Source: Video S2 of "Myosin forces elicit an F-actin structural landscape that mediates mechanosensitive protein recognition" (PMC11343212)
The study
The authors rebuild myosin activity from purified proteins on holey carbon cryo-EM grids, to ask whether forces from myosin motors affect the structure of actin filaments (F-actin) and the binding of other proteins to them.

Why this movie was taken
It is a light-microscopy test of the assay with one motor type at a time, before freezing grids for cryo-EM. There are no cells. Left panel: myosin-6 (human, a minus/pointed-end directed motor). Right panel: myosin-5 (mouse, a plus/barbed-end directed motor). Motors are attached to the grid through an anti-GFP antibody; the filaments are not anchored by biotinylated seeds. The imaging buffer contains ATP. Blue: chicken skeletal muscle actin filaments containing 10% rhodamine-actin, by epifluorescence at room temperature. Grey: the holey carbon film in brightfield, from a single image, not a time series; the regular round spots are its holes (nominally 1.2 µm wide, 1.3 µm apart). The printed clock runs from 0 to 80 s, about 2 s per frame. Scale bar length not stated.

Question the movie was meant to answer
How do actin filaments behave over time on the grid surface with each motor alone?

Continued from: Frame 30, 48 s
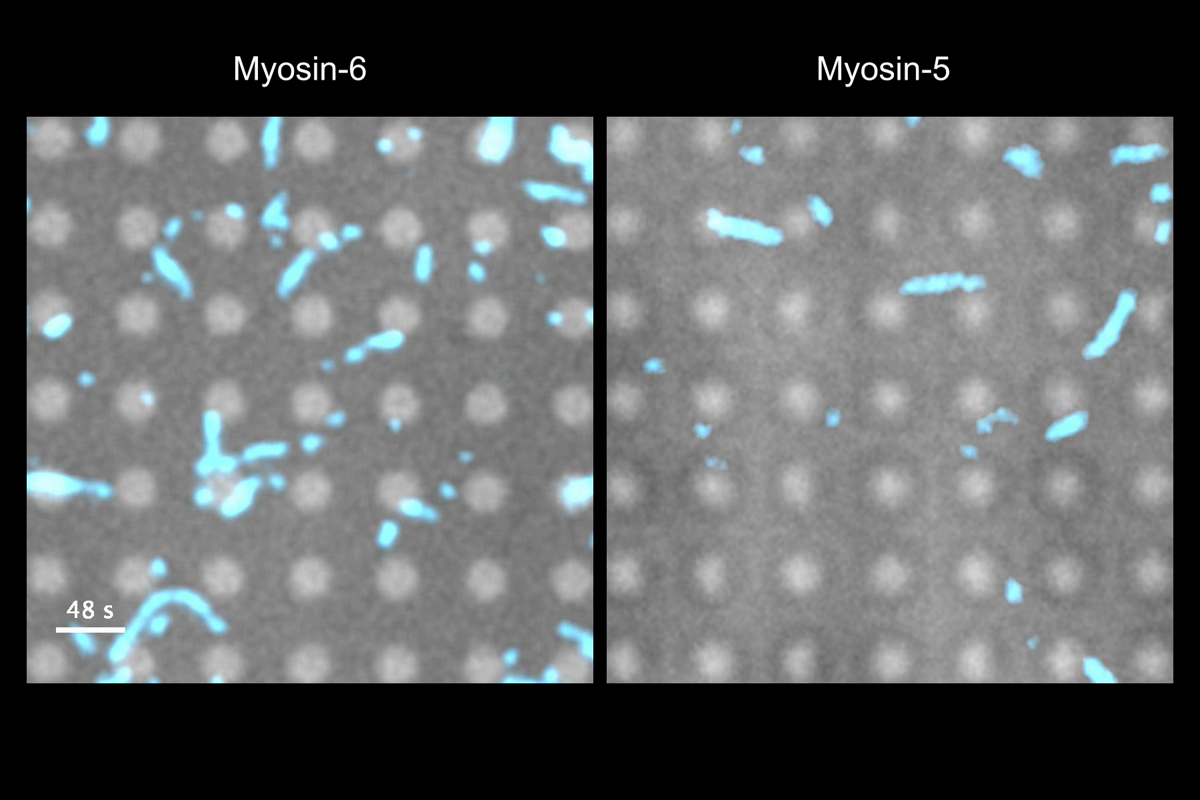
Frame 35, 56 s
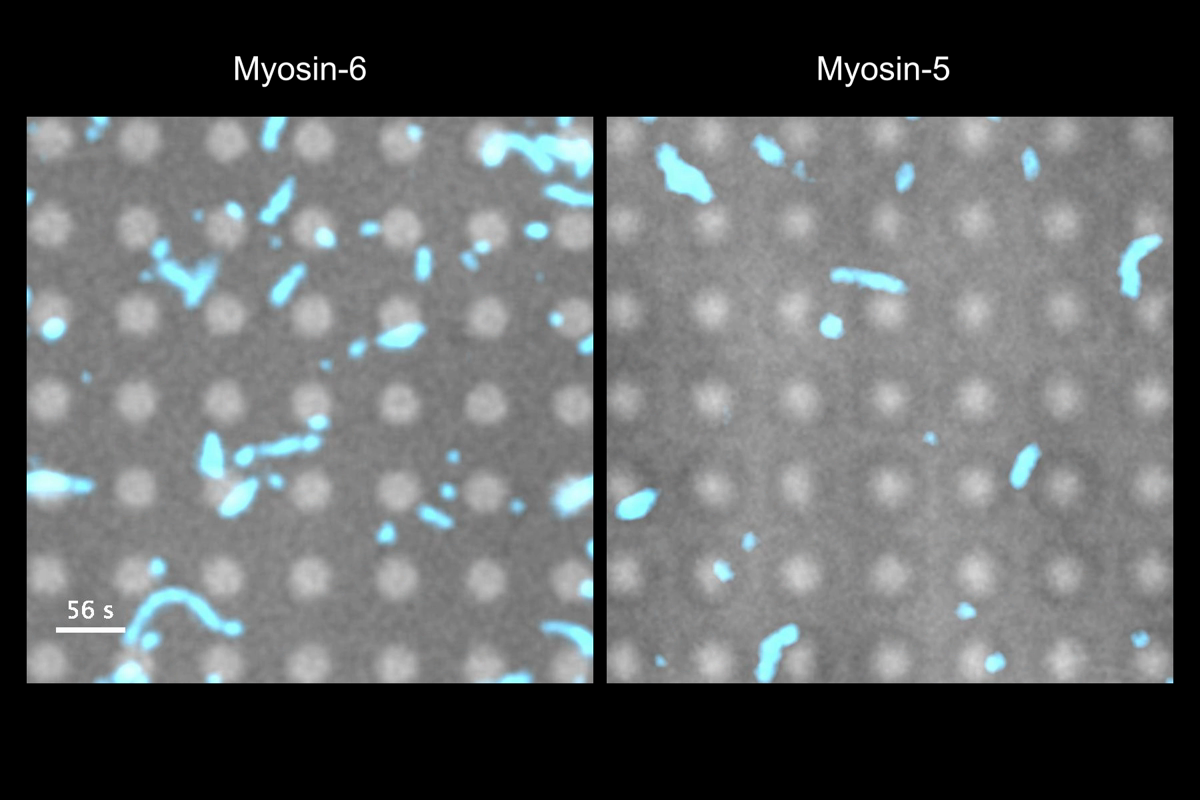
Myosin-5 keeps most filaments gliding at about 0.2–0.3 µm/s, still without visible ATP limitation. The long upper-left filament steers upward, meets a short filament, forms a Y at 54 s and by 56 s the two make one thicker body. Probably they lie side by side, since earlier Ys proved to be crossings. At right, another long filament bends its front end sideways. One small piece near a hole fades between 52 and 54 s, probably detaching. Near the top, a short filament left behind on the carbon shifts no more than about 0.15 µm from 52 to 56 s, so even here some contacts hold without driving.

Myosin-6 still creeps at roughly 0.05–0.07 µm/s. The arch's far end advances about 0.5 µm while its rear withdraws by a similar amount, so the body threads along its own bend, as on myosin-5. The large cluster's upright arm separates from the horizontal filaments, which line up into a longer row. Abrupt changes recur: the bright top body blurs at 52 s and spreads across to its neighbour by 54 s, a piece above the cluster is present only at 52–54 s, and another filament gains a blurred arm at 56 s. Gliding is too slow for these; probably loosely held actin swung free or was captured from solution.

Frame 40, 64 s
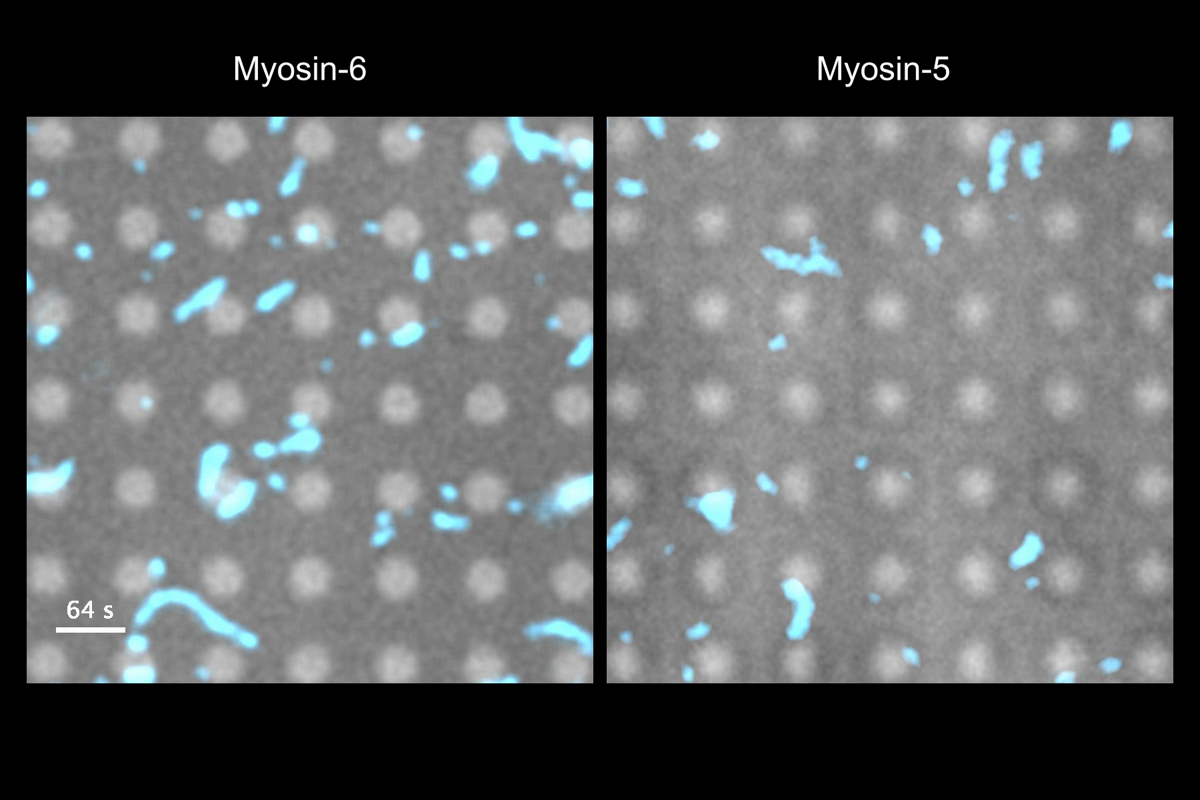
Myosin-5 still glides filaments at about 0.2–0.3 µm/s, and its contacts keep resolving. The thick upper-left body separates by 60 s into a long filament moving up and a short one moving left, so their side-by-side contact was transient. Near the middle, a compact spot divides in two. One piece meets the long filament and by 64 s projects from its far side, while that filament keeps moving left, which fits a crossing without stalling. Another small piece, barely detectable at 56 s, is bright at 58 s and then glides normally, probably after capture from solution. Elsewhere two filaments meet and form a triangular overlap. The short filament that stopped near the top has still not moved by 62 s.

Myosin-6 still creeps at about 0.05–0.07 µm/s, and roughly half of the pieces that can be followed, mostly short ones, barely move. The arch threads onward, and the upper-right bundle releases a bright piece. The filament with the blurred arm becomes straight by 58 s, too abruptly for gliding: probably its loose arm was captured while the other detached or swung into line. It then creeps steadily along its new axis.

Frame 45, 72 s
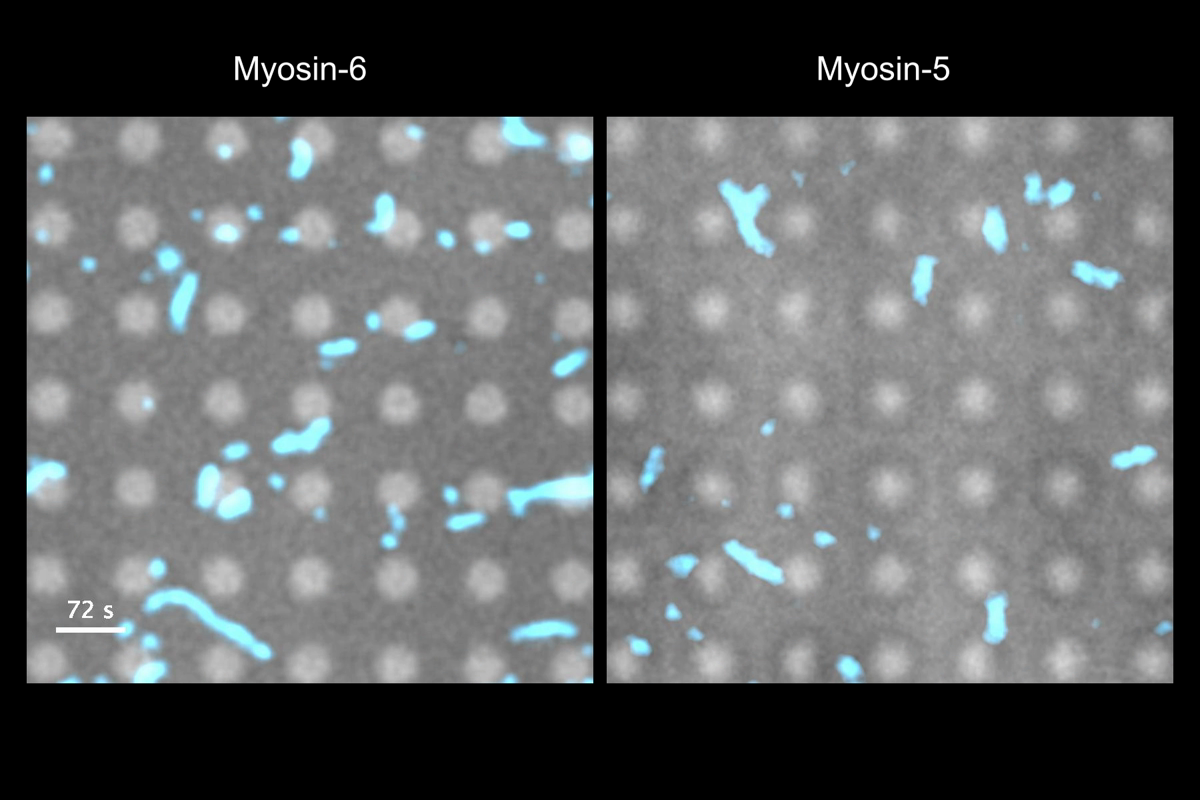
Myosin-5 still glides filaments at about 0.2–0.3 µm/s, so ATP is not visibly limiting. The triangular overlap has parted by 66 s, and the hooked filament nearby straightens as its body threads upward. The long filament that the small piece was crossing at 64 s slides clear, steers upward and meets a short one, forming another Y, probably a crossing. Right of centre, a small piece catches its leader and by 72 s they form one body about 1.3 µm long. Since earlier trains came apart, close following or overlap is likelier than joining.

On myosin-6, moving actin still creeps at about 0.04–0.07 µm/s, and the arch advances while flattening, but its hold is less secure. One bright piece at upper right vanishes by 66 s. Two neighbouring bodies at upper left blur at 70 s; by 72 s one is steeply reoriented and a body lies over 2 µm from the other's former place. In the same step a short filament farther right vanishes and one appears about 2 µm away. Gliding cannot explain this; probably they partly or fully detached, diffused and were recaptured. Conversely, a blurred body at the right edge becomes sharp by 66 s, probably as motors secured it.

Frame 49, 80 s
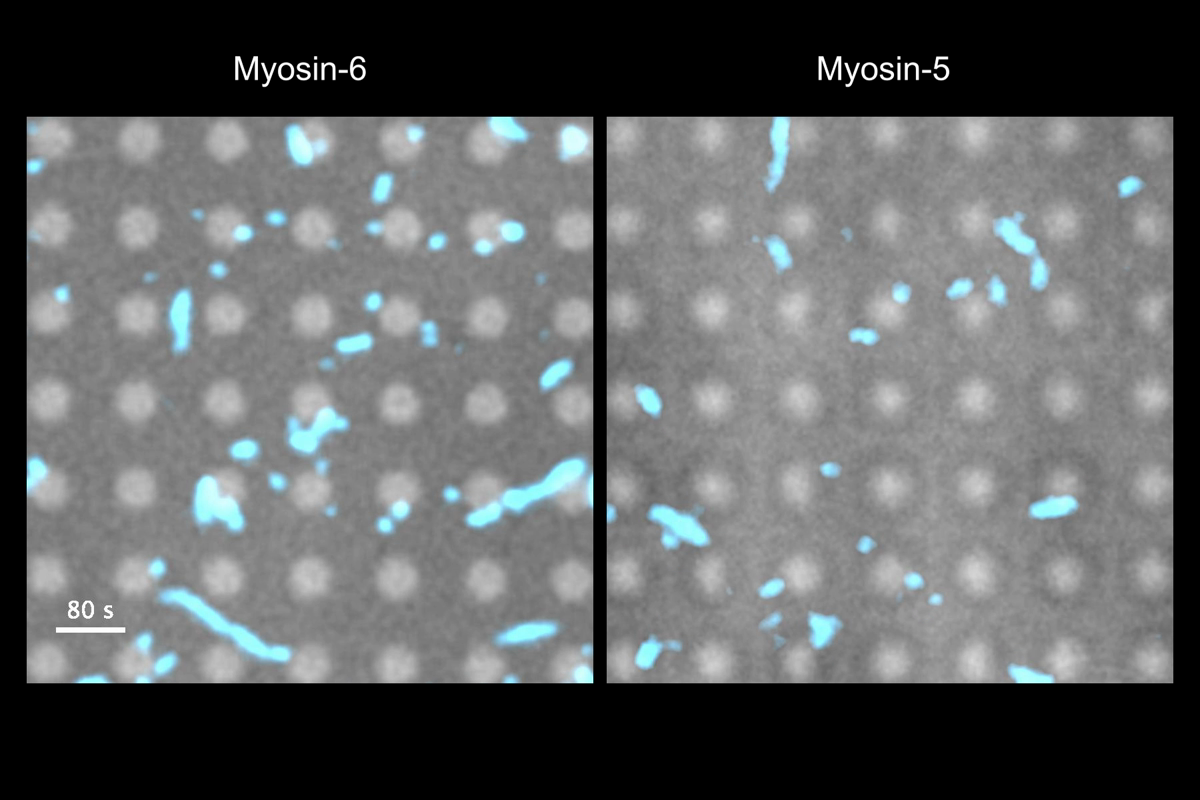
Myosin-5 still glides filaments at about 0.3 µm/s at the end of the movie, so ATP has not visibly become limiting. The upper-left Y parts by 78 s: its long filament leaves upward and the short one stays behind, confirming a crossing. Two compact bodies right of centre, including the 1.3 µm one, also divide into short pieces, which favours overlap or close following over joining. One piece hardly moves beside a hole from 76 to 80 s while its partner glides away, perhaps because it reached too few productive motors there. Farther right, a long filament slides across a short one and the two have almost parted by 80 s.

Myosin-6 still creeps at about 0.05–0.07 µm/s. The arch advances and nearly straightens, while the central cluster opens into several arms. A piece at upper left vanishes by 74 s, probably detached.

Across 80 s, both motors stay active on carbon: myosin-5 transports filaments quickly, with occasional stalls and losses, while myosin-6 moves them slowly. The myosin-6 field ends with roughly 30% less visible filament length, in more and smaller pieces. Stationary pieces keep their brightness, so bleaching is an unlikely cause; release, creeping out of view and separating overlaps probably contribute, and breakage is not excluded.

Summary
The antibody fixes the motors to the carbon, so ATP-driven strokes push actin filaments rather than carrying the motors along them. By 8 s both myosins are moving actin. Myosin-5 glides most filaments at about 0.2–0.3 µm/s in many directions through 80 s, with no visible ATP limitation, though a few short ones stall on the carbon for up to 10 s. Myosin-6 moves its longer filaments at about 0.04–0.07 µm/s, and about a third of the pieces that can be followed barely move. Filaments steer at their front end and the body follows: one on myosin-5 turns and straightens by 14 s, and the lower-left filament on myosin-6 arches by 40 s and is nearly straight by 80 s. With no cross-linker or branching protein listed, contacts prove mostly transient. The myosin-5 Y at 20 s separates by 22 s, and the thick body at 56 s divides by 60 s. Crowded myosin-6 clusters loosen slowly as overlapping filaments slide apart. Some actin vanishes, appears or jumps too abruptly for gliding, probably through detachment and recapture: on myosin-6 repeatedly from 12–20 s onward, and on myosin-5 at 4–8 s. The myosin-6 field ends with roughly 30% less visible filament length, in smaller pieces.

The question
With either motor alone, filaments glide along their length over the carbon and across hole edges. Myosin-5 moves them roughly four to five times faster. The movie answers this clearly for motility: displacements from 0 to 8 s establish it, and 20, 40, 56 and 80 s show that it persists. It answers only partly how securely actin is held: losses on myosin-6 are suggested by changes at 18–20, 44–46, 52–54 and 66–74 s, and on myosin-5 at 4–8 s, but detachment itself is not resolved. Unequal crowding and unknown motor densities prevent a strict motor comparison. Uniform labelling hides polarity, so opposite motor directionality is untested, and the movie reports neither force nor filament structure.

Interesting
1. Filaments on both motors thread through their own bends (myosin-5 at 20–26 s; myosin-6 at 40–80 s). Probably motors capture a fluctuating tip and fix the path. I am fairly confident of the threading, less of its cause. Varying motor density and measuring path curvature would test it.

2. Some actin hardly moves while neighbours glide. On myosin-6 these are mostly short pieces, lasting tens of seconds; one near the lower-left arch keeps its place at 40, 56 and 80 s. On myosin-5 stalls are rarer, as in one filament that stops from 8 to 18 s and then glides off. Inactive heads, sticking to carbon or too few motors under a short filament could explain them, and such bound actin might also load moving filaments. I am confident of the immobility, not the cause. Removing inactive motors and omitting motors altogether would help distinguish these.

3. Abrupt losses and reorientations occur on both motors but are seen more often on myosin-6, which could mean weaker retention. My confidence is low, because its field holds more actin, so more events are expected. Matching motor and actin densities, adding methylcellulose or biotinylated anchors, and imaging faster would test whether detachment depends on the motor.

